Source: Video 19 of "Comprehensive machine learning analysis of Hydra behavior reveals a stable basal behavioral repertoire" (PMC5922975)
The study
The authors film Hydra polyps, extract motion and shape features from 5 s windows of video, and use machine learning, both supervised and unsupervised, to classify what the animals do.

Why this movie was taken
One Hydra polyp (Hydra vulgaris, AEP strain) was imaged for 3 days and nights on a 12 h light/12 h dark cycle, in a chamber between two coverslips with a 100 µm spacer. Its 5 s windows were placed on a two-dimensional map (t-SNE) by similarity of their features, and the map was cut into regions. This movie collects example clips from one region. It is a grid of 42 panels (7 columns by 6 rows), apparently different moments of the same animal played in parallel. The animal appears bright on a dark background; no fluorescent marker is described for this recording. The body column and tentacles are visible. The printed clock runs from 0.0 to 4.8 s over 25 frames (0.2 s per frame). No scale bar is given; light or dark phase is not stated for each clip.

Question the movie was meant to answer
What do the body and tentacles do in the clips grouped in this region, and do the clips share a recognisable behavior?

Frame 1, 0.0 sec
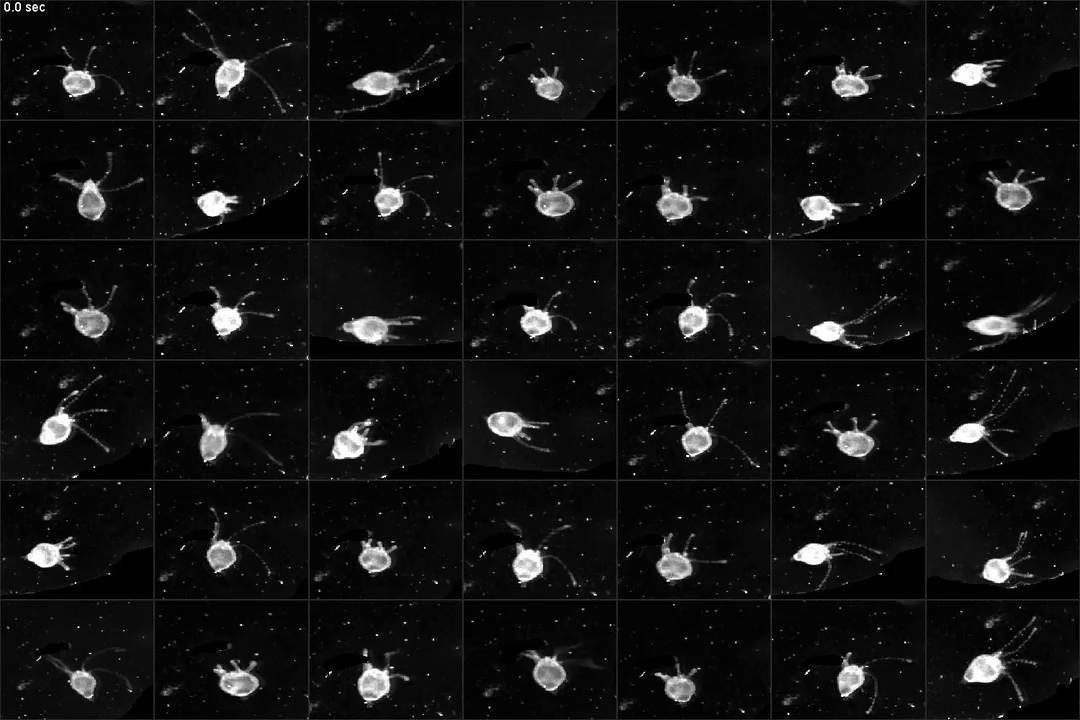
A Hydra polyp is a two-layered epithelial tube, with a basal disc at one end and a mouth ringed by tentacles at the other. Its epithelial cells are also its muscle: ectodermal cells carry fibres running along the body and shorten it, while endodermal fibres run around it and can narrow and lengthen it. Diffuse nerve nets coordinate both layers, and other work ties bursts of activity in one net (CB neurons) to longitudinal contraction. The gut cavity is a water-filled skeleton, so a shortening column bulges outward. The map region tests whether windows grouped by shape and motion features share one such motor act.

At clock 0.0 the polyp is already short in nearly every clip: the column is a ball or a squat pear, with only a few spindle-like bodies retaining some length, so its longitudinal muscle has probably shortened recently or is still shortening. The tentacles are less uniform, stubby in some clips and long, thin and beaded in others; the beads are probably clusters of stinging cells in battery cells. Body and tentacle muscle can therefore be in different states. One frame cannot tell an active contraction from a held posture or the start of re-extension.

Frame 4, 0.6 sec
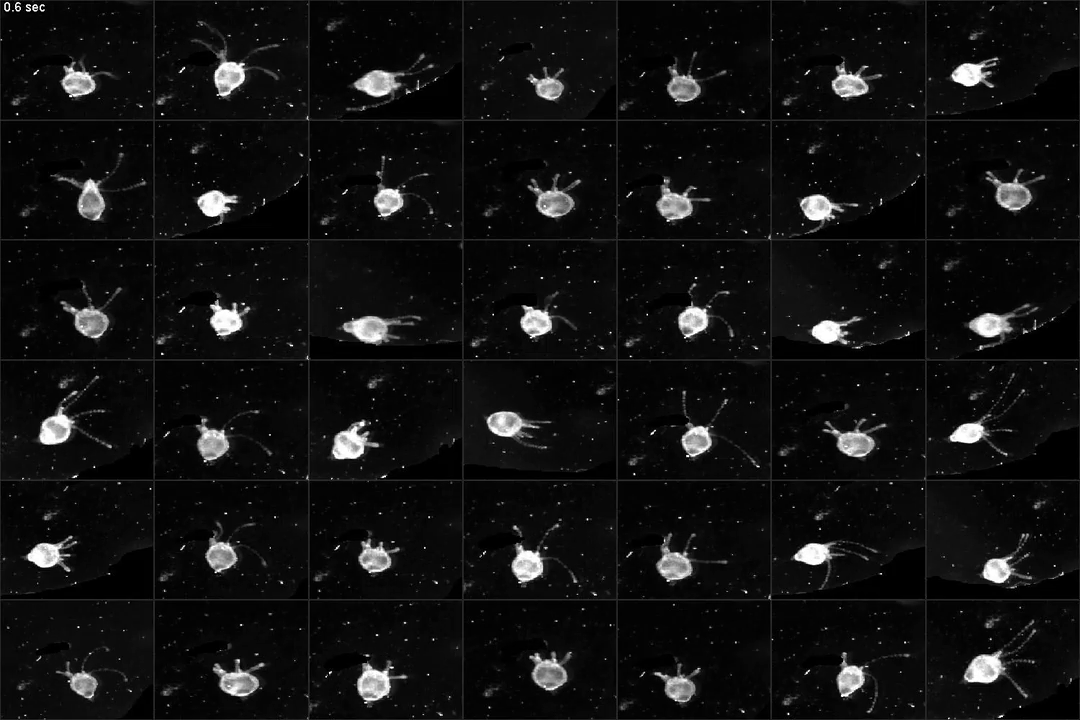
The polyp is actively contracting in a minority of clips, so some of the short bodies seen at 0.0 were caught mid-contraction. In about ten clips the tentacles pull in within 0.6 s, and in several of these the column shortens too. Three spindle-shaped bodies become rounder, the fastest losing about 14% of its length, and one pear with very long tentacles becomes a shorter, plumper pear while its tentacles shorten and bow. The bowing probably comes from water drag as the head is pulled toward the foot. Another pear rounds up with two long tentacles still out, so the column can contract ahead of the tentacles or without them.

In one already round polyp, the tentacles collapse to stubs by about 0.4 s and then stay there, so the stroke is brief and the short state outlasts it. Such speed fits an electrically triggered twitch of longitudinal muscle, probably spread by nerve net and gap-junction-coupled epithelium, rather than slow loss of gut fluid.

Most other clips barely change. They may lie between pulses of a contraction burst, or simply be held short; no column clearly re-extends.

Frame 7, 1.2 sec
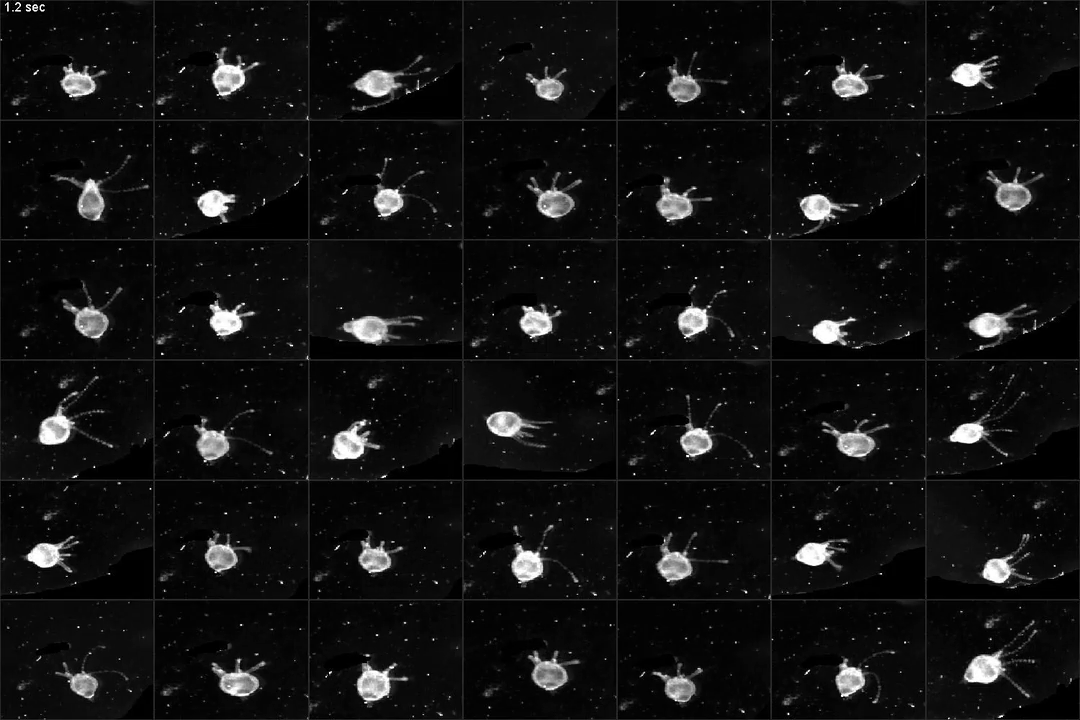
In about eight clips the polyp pulls its tentacles in. Many of these bodies were already short, so their stroke falls mainly on the tentacle muscle. Two round polyps with long, bowed tentacles reduce them to stubs by about 1.0 s while the column only rounds slightly. The pear with very long tentacles completes the largest stroke: its column becomes nearly as wide as long while its tentacles collapse.

The column leads in a spindle-shaped polyp: it is already shorter and plumper at 0.8 s, yet its tentacles stay long until 1.0 s and then lose roughly half their length within 0.2 s. Tentacles may simply lag the column, or a later pulse may recruit them. In other work the contraction-burst net does not extend into the tentacles, which carry their own neuron subset (PMC8144215), so separate recruitment is plausible.

Several tentacles of one animal shorten nearly together, which favours a shared excitatory signal over local responses to touch. Differences in start time between clips carry no biological order, because they are separate moments. The shortened tentacles stay short, and most other polyps hold their posture, so a brief stroke followed by a held short state still fits.

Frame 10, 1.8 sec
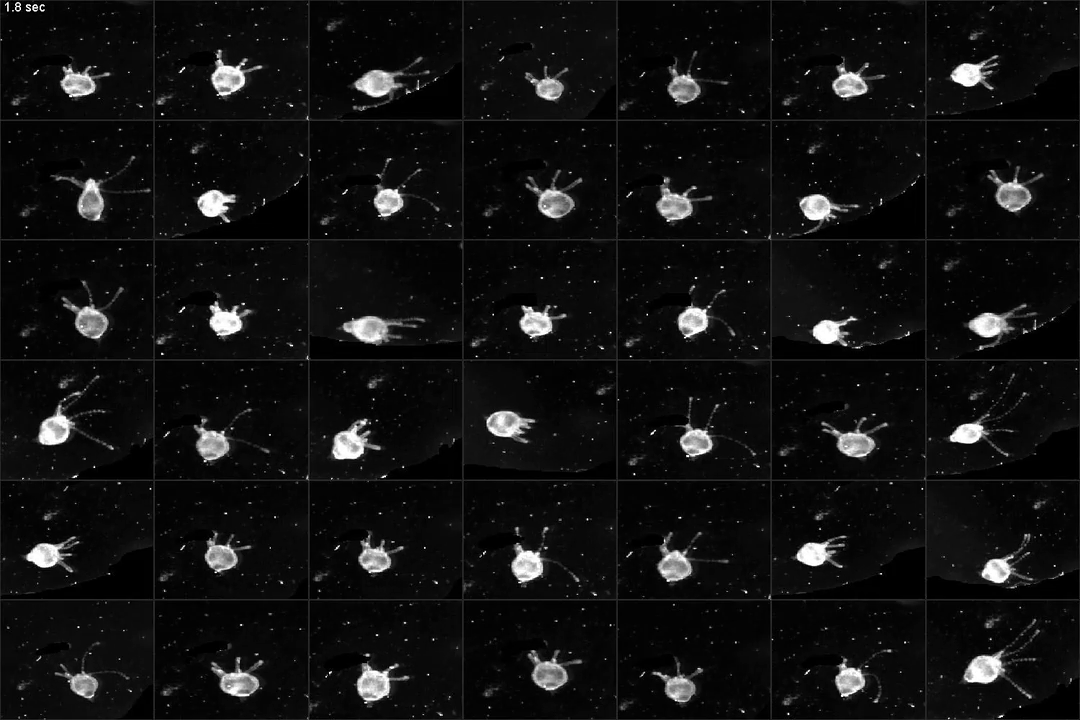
Between 1.2 and 1.8 s, one polyp clearly fires a tentacle contraction while its column, already a plump oval, hardly changes. Its tentacles are still long at 1.2 s. By 1.4 s most have shortened sharply, while one outer tentacle still trails; it is retracting at 1.6 s and short by 1.8 s. This again fits a shared excitatory pulse, but the tentacles need not respond in perfect step. The lag of 0.2 to 0.4 s could reflect later excitation of that tentacle's epithelium, or extra drag against the water or coverslip; the movie cannot separate these. A column near its shortest length would have little further to move, so the lack of body change does not show that its muscle was silent.

A second polyp repeats its own stroke. Its tentacles had collapsed to stubs by 0.4 s and have since lengthened slightly, and at 1.8 s they pull in again, about 1.6 s after the first stroke began. Two strokes in one animal, with only partial relaxation between them, are what a contraction burst should look like.

Nearly all other polyps hold their posture, including those with long tentacles, and none clearly re-extends. Relaxation is evidently much slower than the contraction stroke.

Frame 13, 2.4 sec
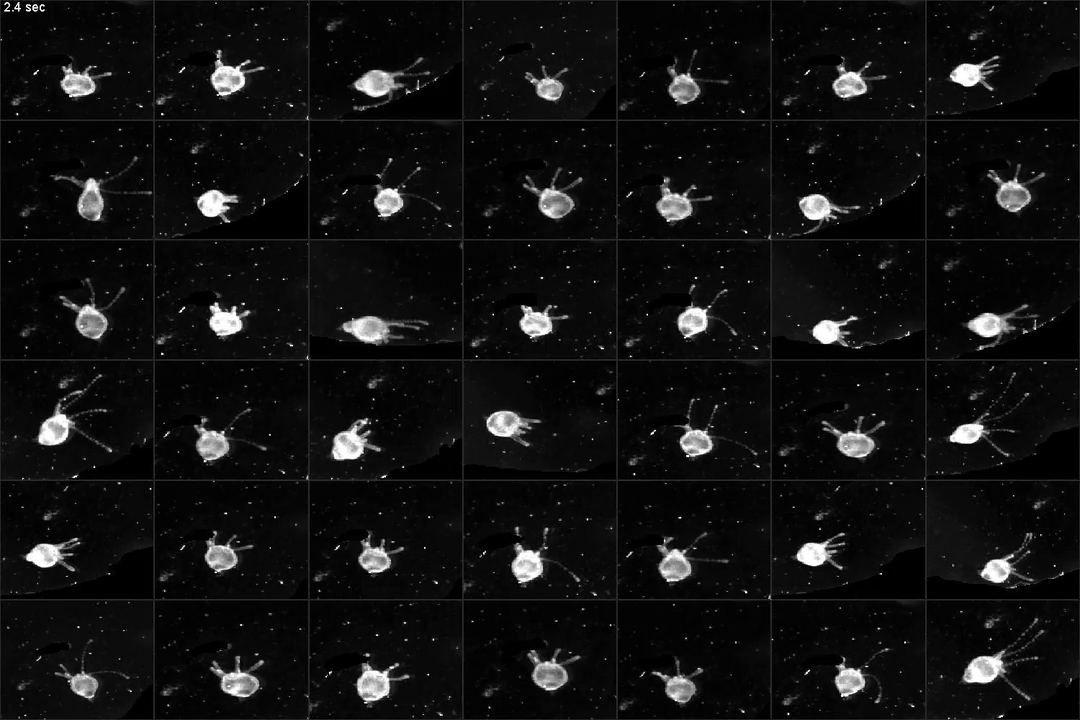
No polyp makes a new contraction stroke in this interval, and the quiet lets slow recovery show. In about five clips the column lengthens slightly and narrows, most clearly where a head begins to stand out again from a rounded body. One polyp that was broader than long regains a narrow neck below its tentacles by 2.4 s. The change is small and gradual, far slower than a stroke, as expected if longitudinal muscle is relaxing while tissue elasticity or circular muscle restores length; the movie cannot say which.

Most other columns stay balls, ovals or squat pears, and the tentacles retracted earlier remain short or lengthen only a little. Long, beaded tentacles also stay out on some equally compact bodies, so a short column does not by itself keep the tentacles contracted.

The short state probably persists through residual muscle tension and slow mechanical recovery. Shape alone cannot tell a pause within a contraction burst from the end of one. So far, the clips share a contracted column, with the first signs of relaxation in a minority.

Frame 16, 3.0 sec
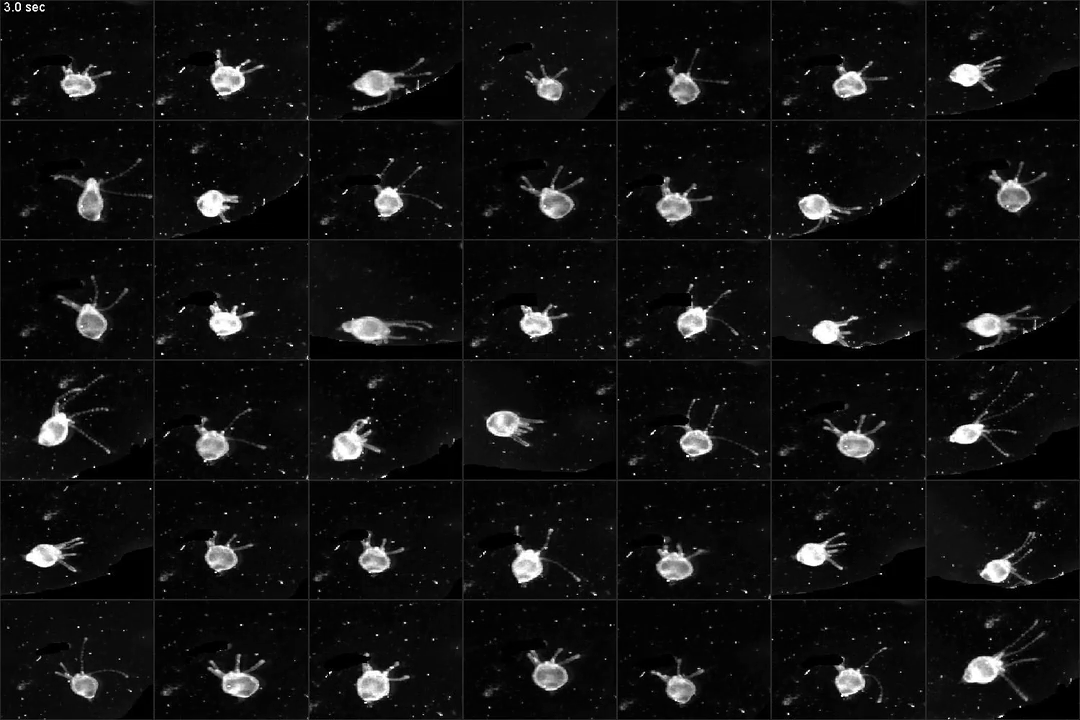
One polyp fires a full contraction that engages column and tentacles together, after its column had begun to re-extend. At 2.4 s it is a pear narrowing to the head, with one very long tentacle. By 2.6 s the tentacles smear from fast movement as the column rounds up, and by 2.8 s the body is a squat, wider oval. The widening as it shortens fits longitudinal muscle squeezing a gut cavity whose fluid has no time to leave.

Most other tentacles are already short at 2.8 s, while the longest still trails; it shortens by 3.0 s. This second case of a lagging tentacle weakens the idea of perfectly simultaneous recruitment, though drag on a long tentacle could also delay it. A contraction-burst pulse reaching the body, with the tentacle epithelium recruited alongside or just after, is the likely trigger, but no neural activity is recorded here.

Meanwhile re-extension spreads. Since 1.8 s nearly half of the columns have lengthened and narrowed measurably, with heads re-emerging from several rounded bodies. Contraction and recovery therefore sit side by side in these clips, the first taking a few tenths of a second and the second more than a second.

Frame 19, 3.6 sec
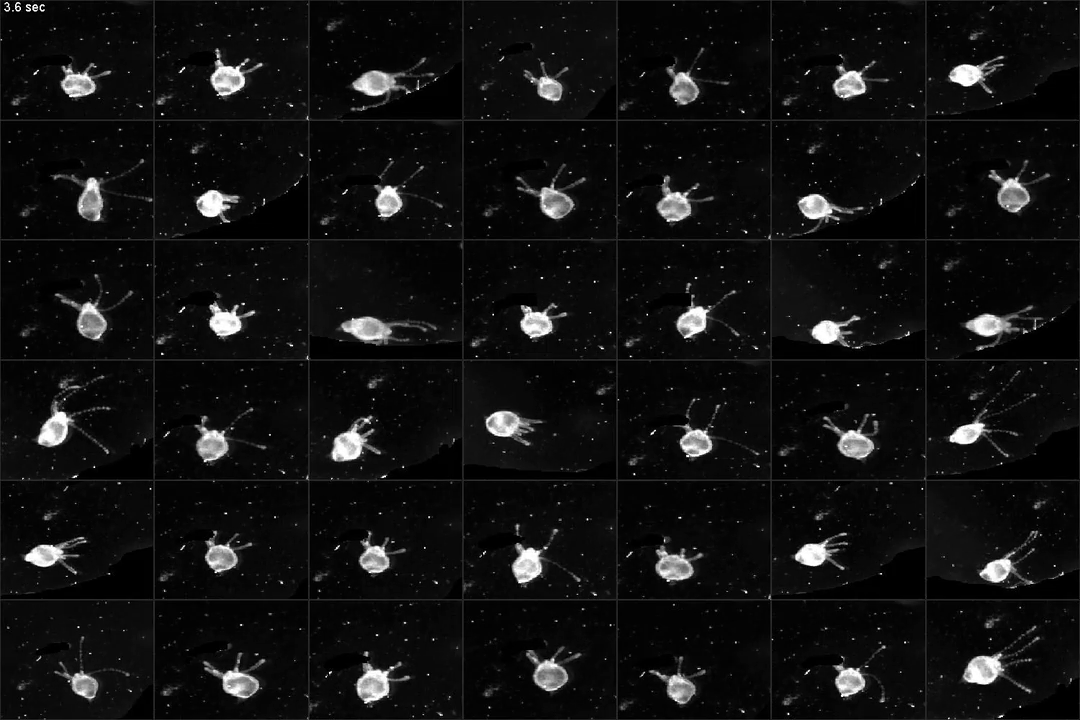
One polyp contracts its column while its tentacles stay out, the reverse of the tentacle-dominated strokes seen earlier. This body had lengthened to a pear; from 3.0 s it shortens and broadens, by several percent in each direction by 3.6 s, yet its long, beaded tentacles shorten only a little. Body and tentacle muscle can therefore be driven separately in either direction, which would fit the region-specific motor circuits described in other work (PMC8144215). A weak pulse that hardly reached the tentacles is another possibility.

In an oval polyp, one tentacle curls by 3.2 s, hooks near its tip by 3.4 s and stays bent while its neighbours barely move. This local bending would fit stronger contraction along one side of the tentacle epithelium, so not every tentacle movement here need be part of a whole-animal pulse. Passive folding against the water or a coverslip is also possible.

In the polyp that contracted fully by 3.0 s, the compact shape persists. About ten other columns keep lengthening and narrowing, so slow relaxation is now the commonest change in the clips.

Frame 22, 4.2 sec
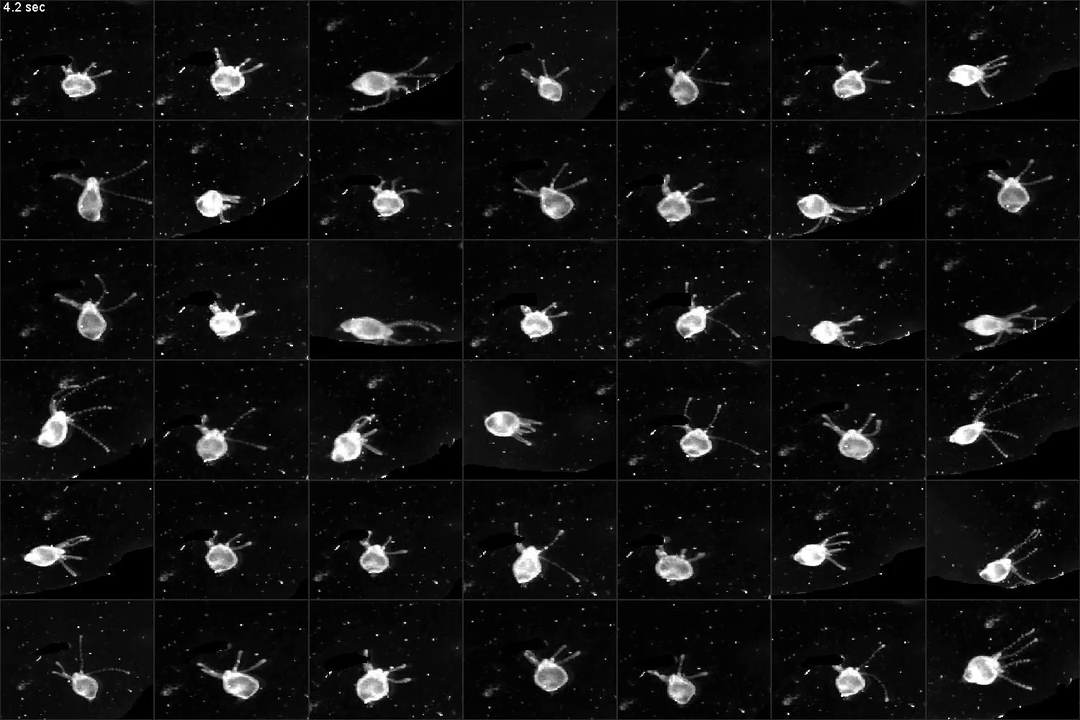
One polyp fires a whole-animal contraction, and here the column leads the tentacles. It had been slowly lengthening, and at 3.6 s it is a small pear with a distinct head and long tentacles. By 3.8 s the head has been drawn toward the foot, the column is rounding and the tentacles blur with movement. At 4.0 s the body is nearly a ball, yet two tentacles are still long; by 4.2 s these too are short and the column is a broad, squat oval.

The order suggests that a contraction-burst pulse shortens body muscle first and tentacle muscle slightly later, or that two closely spaced pulses act in turn. Drag could also delay the long tentacles, and because the column is still widening as they shorten, the movie does not rule it out.

The hooked tentacle of the other polyp stays bent, so that local posture is held. The polyp whose column contracted with its tentacles out shortens a little further. Roughly half of the columns lengthen in the same 0.6 s, several now clearly pear- or spindle-shaped, so the contracting animals stand against a background of slow relaxation.

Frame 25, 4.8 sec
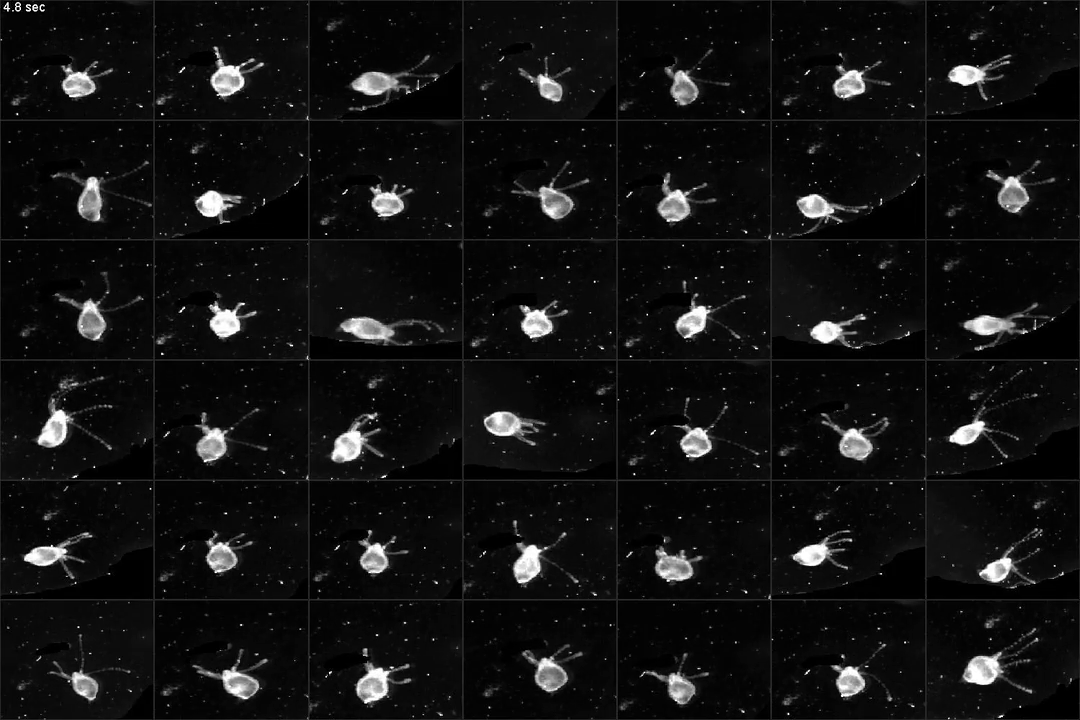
No polyp makes another large stroke as the clips end. The animal that contracted fully by 4.2 s stays a squat oval with stubby tentacles for the next 0.6 s, so a fast stroke is again followed by a held short state. The polyp that contracted at 2.6 to 3.0 s draws its slightly regrown tentacles in a little by 4.4 s. That would fit a weak second pulse, about 1.8 s after the first, acting on muscle with little shortening left, but the change is small.

Most other animals are recovering. About three quarters of the columns are longer and narrower at 4.8 s than at 1.2 s, and the clearest have gained 15 to 25% in length while their outline area hardly changed. The body is therefore reshaping around the fluid it already holds, with no sign that it must first take up water. Residual tension in longitudinal muscle probably sets the slow pace, and few columns become fully slender within 5 s.

Across the clips, the shared feature is a compact column, with brief contractions of tentacles or whole body and slower partial re-extension. The region therefore fits contraction and its aftermath, probably including pauses within contraction bursts, rather than one synchronized movement. Tentacle length stays variable throughout.

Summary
The Hydra polyp is a muscular epithelial tube around a water-filled gut. Ectodermal longitudinal fibres shorten it, and trapped fluid makes it bulge. At 0.0 s the column is already compact in most clips. Strokes cluster early: by 1.2 s roughly sixteen polyps have pulled in their tentacles, rounded up, or both. Later strokes are rare. One polyp contracts column and tentacles at 2.4–3.0 s and another at 3.6–4.2 s; a third contracts its column from 3.0 s with its tentacles still out.

Recovery is the commonest change after about 1.8 s. By 4.8 s about three quarters of the columns are longer and narrower than at 1.2 s, at nearly constant outline area, so they reshape around fluid they already hold. A stroke usually takes under a second, and partial recovery takes several. This matches other work describing stepwise fast shortening followed by slow re-extension (PMC10396340). Contraction-burst pulses are the likely trigger, but no neural activity was recorded.

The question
The movie answers partly. The clips share a recognisable state: a compact column (0.0 s, nearly all panels), with fast strokes in a minority and slow partial re-extension in most. Frames 0.0 and 1.2 s show the early strokes, 2.4 to 3.6 s and 3.6 to 4.2 s the late ones, and 1.2 to 4.8 s the re-extension. Tentacles share no single action: they range from stubs to long and beaded, and contract, stay out or slowly lengthen.

This fits a contraction burst, including the intervals between pulses. Two polyps support it directly by contracting twice, 1.6 and about 1.8 s apart, though the second stroke of the latter is weak. In the clips the authors group as initial contraction, many bodies start longer, so the present region probably catches animals later in a burst. All clips come from one animal and are not all independent: one ends in nearly the pose in which another begins, so these two are probably consecutive windows.

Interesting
1. Three polyps partly re-extend before their late contractions, and one regrows its tentacles slightly between two strokes 1.6 s apart. This suggests a burst of pulses with incomplete relaxation. Recovery is clear; its driver (tissue elasticity or endodermal circular muscle) is not. Calcium imaging of both epithelial layers with length tracking would test this.

2. Column and tentacles are not locked together. The column leads the tentacles in a spindle-shaped polyp at 0.8–1.2 s and in the 4.2 s contraction, and contracts almost alone from 3.0 s, while other strokes move mainly tentacles. The contraction-burst net reportedly does not enter the tentacles (PMC8144215), so they may be excited later or separately, or drag may slow them. I am fairly sure of the lag and unsure of its cause. Faster filming with calcium imaging of tentacle epithelium, in media of different viscosity, would separate these.

3. One tentacle hooks at about 3.4 s and stays bent to 4.8 s while its neighbours barely move. Local control of tentacle muscle could act independently of whole-animal pulses, but passive folding against the glass is possible, so confidence is low. Imaging in a deeper chamber, with calcium signals compared across the two sides of the tentacle, would test it.

